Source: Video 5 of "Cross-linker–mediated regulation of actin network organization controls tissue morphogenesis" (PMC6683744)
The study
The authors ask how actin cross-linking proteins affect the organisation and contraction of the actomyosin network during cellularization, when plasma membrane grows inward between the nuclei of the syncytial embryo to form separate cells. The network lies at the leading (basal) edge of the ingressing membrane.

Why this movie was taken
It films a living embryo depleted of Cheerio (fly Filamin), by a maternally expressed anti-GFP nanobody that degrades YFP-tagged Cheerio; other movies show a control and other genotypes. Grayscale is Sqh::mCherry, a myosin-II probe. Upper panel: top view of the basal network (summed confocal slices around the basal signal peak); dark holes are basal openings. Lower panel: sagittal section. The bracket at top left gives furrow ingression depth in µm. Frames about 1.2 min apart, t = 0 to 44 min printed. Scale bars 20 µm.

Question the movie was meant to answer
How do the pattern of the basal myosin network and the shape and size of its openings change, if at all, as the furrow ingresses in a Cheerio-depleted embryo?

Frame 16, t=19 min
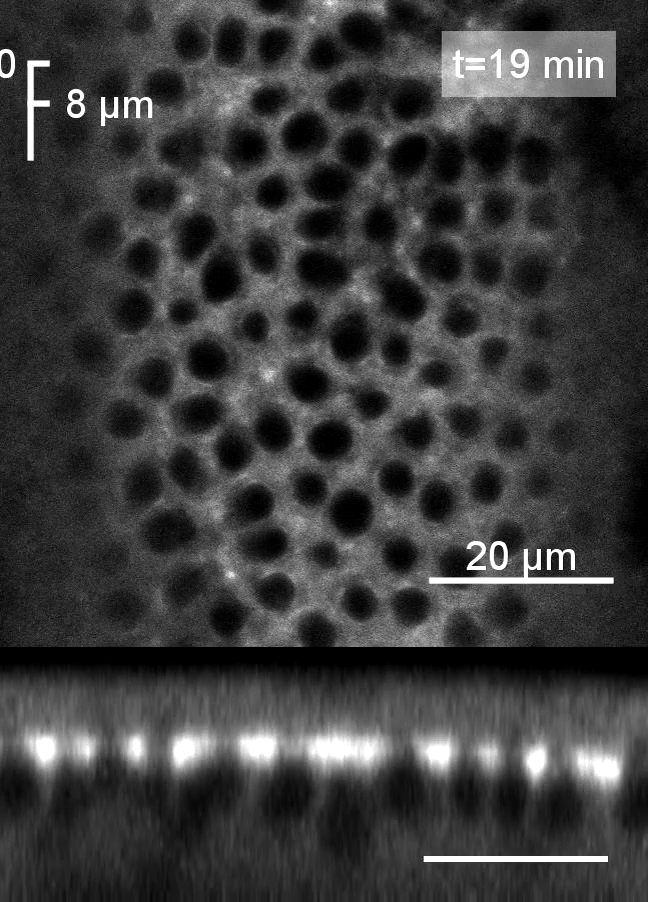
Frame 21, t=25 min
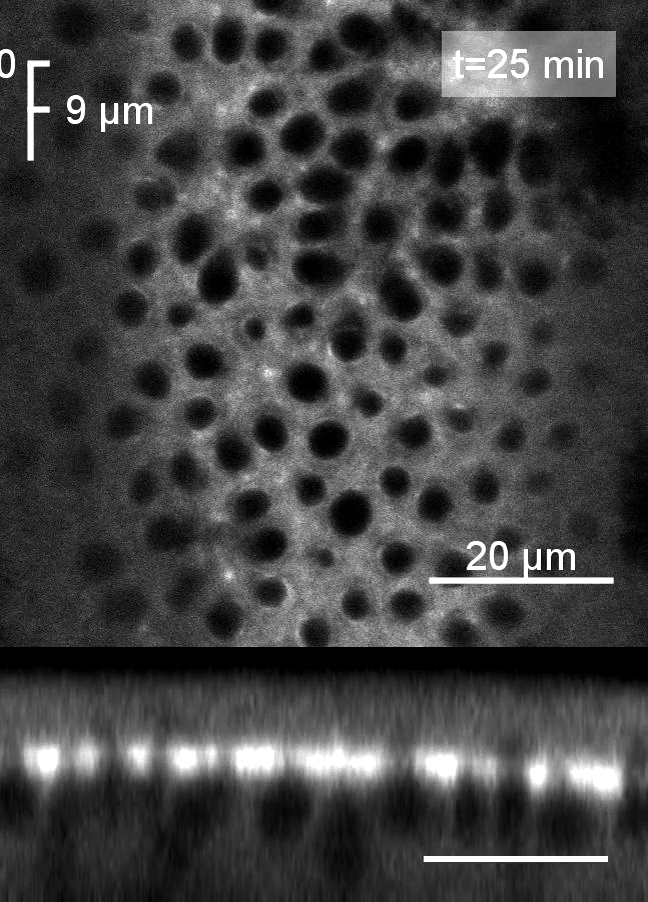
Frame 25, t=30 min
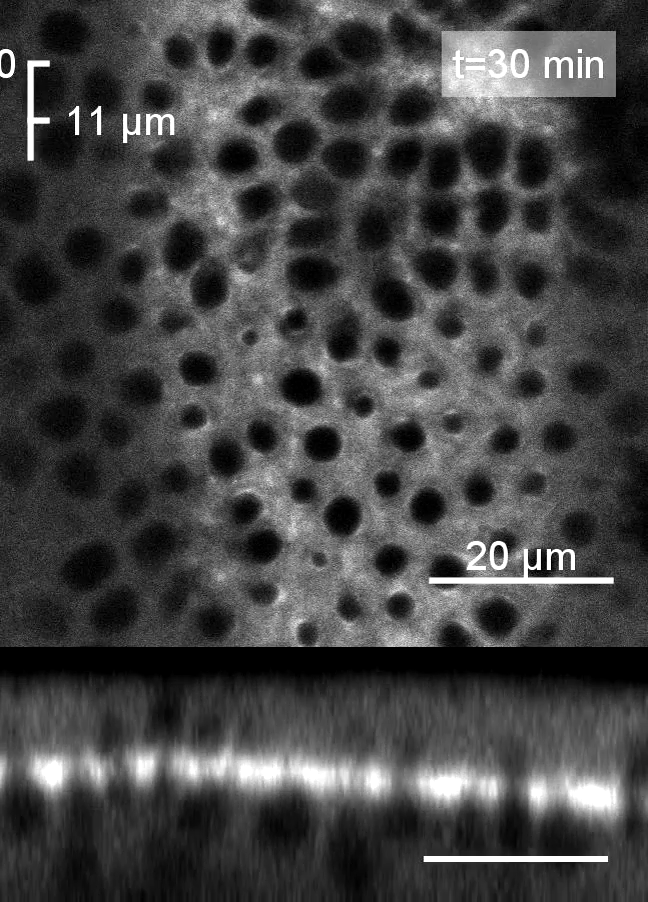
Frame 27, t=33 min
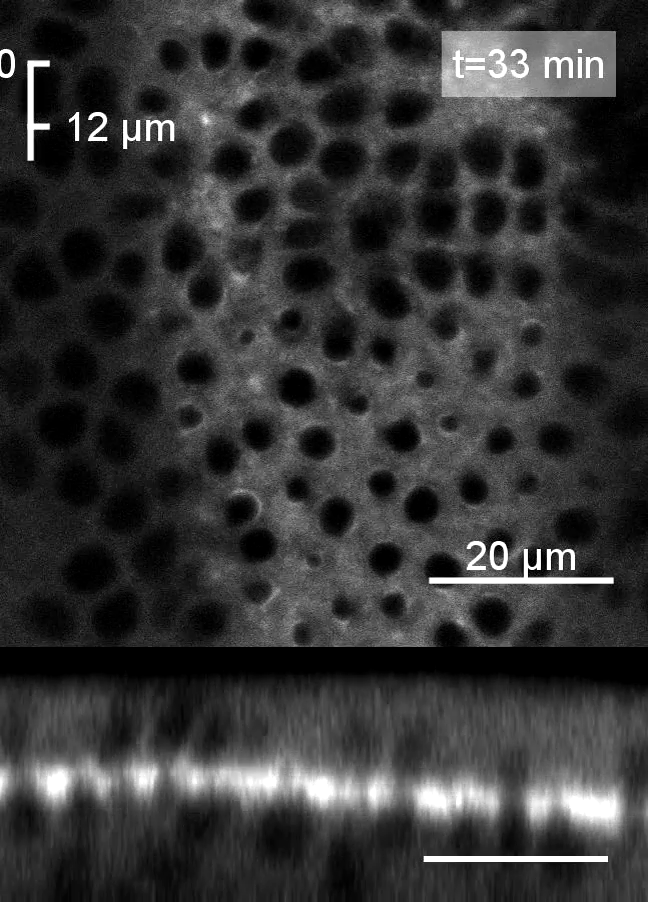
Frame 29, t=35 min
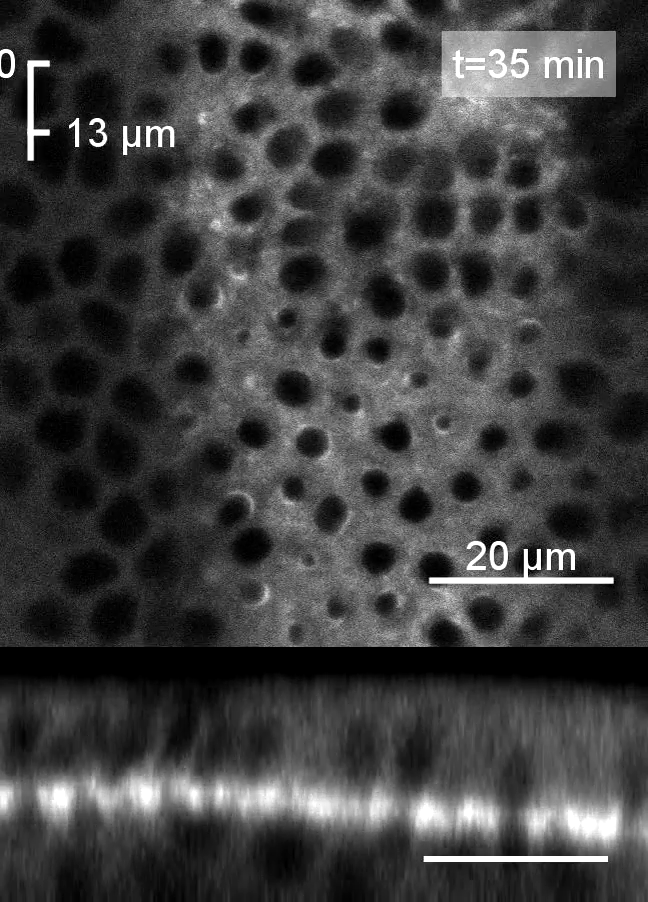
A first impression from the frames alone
Openings narrow well before rims form, while myosin spreads as a broad basal sheet. Seen: many openings shrink between 19 and 30 min while Sqh mainly fills the widening spaces between cells and section foci broaden into a strip. Distinct rims become common only from about 33 min. Neighbours largely keep their places, so openings lose area without an obvious contraction of the whole array. Established: ring constriction is the usual account of basal narrowing. Inference: early closure may come from contraction of a diffuse actomyosin sheet, or from growth of the basal membrane floor, with rims forming later or only finishing the job. The front's changing depth along nuclei could account for part of the narrowing.

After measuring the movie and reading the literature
Cell bases narrow before clear myosin rims
In one fly embryo lacking Filamin, 12 of 17 followed cell-base openings had lost over a quarter of their area by about 30 minutes, 11 of them before any sustained bright myosin rim could be detected; the shrinking itself is already reported in the paper, and a thin rim hidden by blur is not ruled out.

What cannot be settled comes first. The movie has no actin or membrane marker and no force test, and the early edges of the openings are blurrier than those in my simulation. It therefore cannot show what drives closure, or that thin rims are absent. There is one Cheerio-depleted embryo.

During cellularization the base of each forming cell is an opening bordered by actomyosin, and a contractile ring is usually credited with closing it. The first reader saw openings shrink before rims were visible, while myosin filled the spaces between.

The shrinking is real. Median area falls from about 15 to 9.5 µm2 between frames 9 and 25. Of 17 central openings followed, 12 lost more than a quarter of their area by frames 24-26 and 5 did not; the array's extent changed by 4% or less. Of those 12, 11 had no sustained detectable myosin rim by frame 25. In the frames printed from 15 to 25, at most one opening in 21-25 passed the rim test.

The later half of the claim is weaker. Rims never become common: 4 of 25 openings at frame 33, and 6 of 17 tracks ever. On two of three measures late edges hardly differ from rimless simulations, although partial crescents are visible by eye. Edges also sharpen with time, so rims may be partly unmasked rather than newly formed.

In one bnk mutant embryo the order is clearer. Rims were found in 0-1 of 17-20 openings at frames 15-21 as area fell to 10.7 µm2, then in 18 of 22 by frame 31. Yet its first frames also gave rim calls among few measurable openings, and no simulation was run there. In a bnk Cheerio double mutant, openings shrink at nearly constant depth with no rim I can see. The control has strong edges throughout, from 2-7 measurable openings per frame.

Contraction of a diffuse meshwork is the best reading and close to the authors' own: they report premature constriction and a diffuse meshwork, plot area against depth and time, and show small holes in a continuous myosin sheet. Their STED images are the main caution: F-actin arcs line still-wide openings in a Cheerio-depleted embryo. A thin ring could be working unseen.

The narrowing and the sheet are thus in the source paper. What is left is the order of area loss and detectable myosin rim, a small addition that needs more embryos, actin and membrane markers in depth-corrected stacks, and local cuts of sheet and edge.

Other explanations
1. Thin edge bundles close the openings, hidden by confocal blur and the 3-5 slice sum (about 30%; may coexist with the sheet). For: STED arcs, real edges blurrier than the simulation, summed projection. Against: bnk-/- STED edges look less bundled though narrowing is similar. Not excluded.
2. Changing front depth along nuclei or loss of focus (about 12% as main cause; a part is likely). For: printed depth goes 8 to 12 µm in frames 16-27, the left flank leaves focus, and local depth per opening could not be measured. Against: closure at near-constant depth in the double mutant (another genotype); control area stays much larger at matched depth (Fig. 4R); neighbours in one plane diverge, 0.16 to 1.26 of initial.
3. Growth of a basal membrane floor without contraction (about 5%). No membrane marker; untested.
4. Display scaling, bleaching or drift (under 3%). Scaling exists but local ratios largely cancel it; drift under 1 µm to frame 22 and under 2 µm to frame 27.

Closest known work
PMC6683744 (source, opened in passages) is nearest: same genotype, with area loss and meshwork shown. What is left: the order of area loss and detectable myosin rim per opening, 11 of 17 in one embryo.
PMC8081525 (opened, passages): Graf loss gives premature constriction and bottleneck nuclei; same early narrowing without a polygonal network, but described as premature rings rather than a sheet.
PMC4958320 (opened, passages): in wild type a broad early myosin network narrows into edges and rings come later; same diffuse-to-ring order, but edges narrow instead of the spaces widening.
PMC4825652 (opened, passages): Drak loss disorganises ring myosin and reduces constriction; some constriction persists.
Cited there, not opened: Schejter and Wieschaus 1993, Reversi 2014, Xue and Sokac 2016, Thomas and Wieschaus 2004.

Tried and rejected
Rim index averaged round each opening: flat in Cheerio KD, rises in bnk-/- to 1.25; it misses crescents. 80th-percentile rim index: unstable (95% baseline 1.99); its correlation with core brightness is present in nearly all frames and probably comes from the half-maximum edge, so the idea that rims appear as the nucleus leaves was dropped. First run of that script printed nothing. Hessian ridge: rises from frame 15 but confounded by step edges. Initial size does not predict closure (r = 0.05, n = 17). Two of 17 tracks end at 1.18 and 0.86 of initial area after earlier loss, probably late tracking errors. Total sheet myosin not measured, because frames are rescaled. No matched-blur simulation was run.

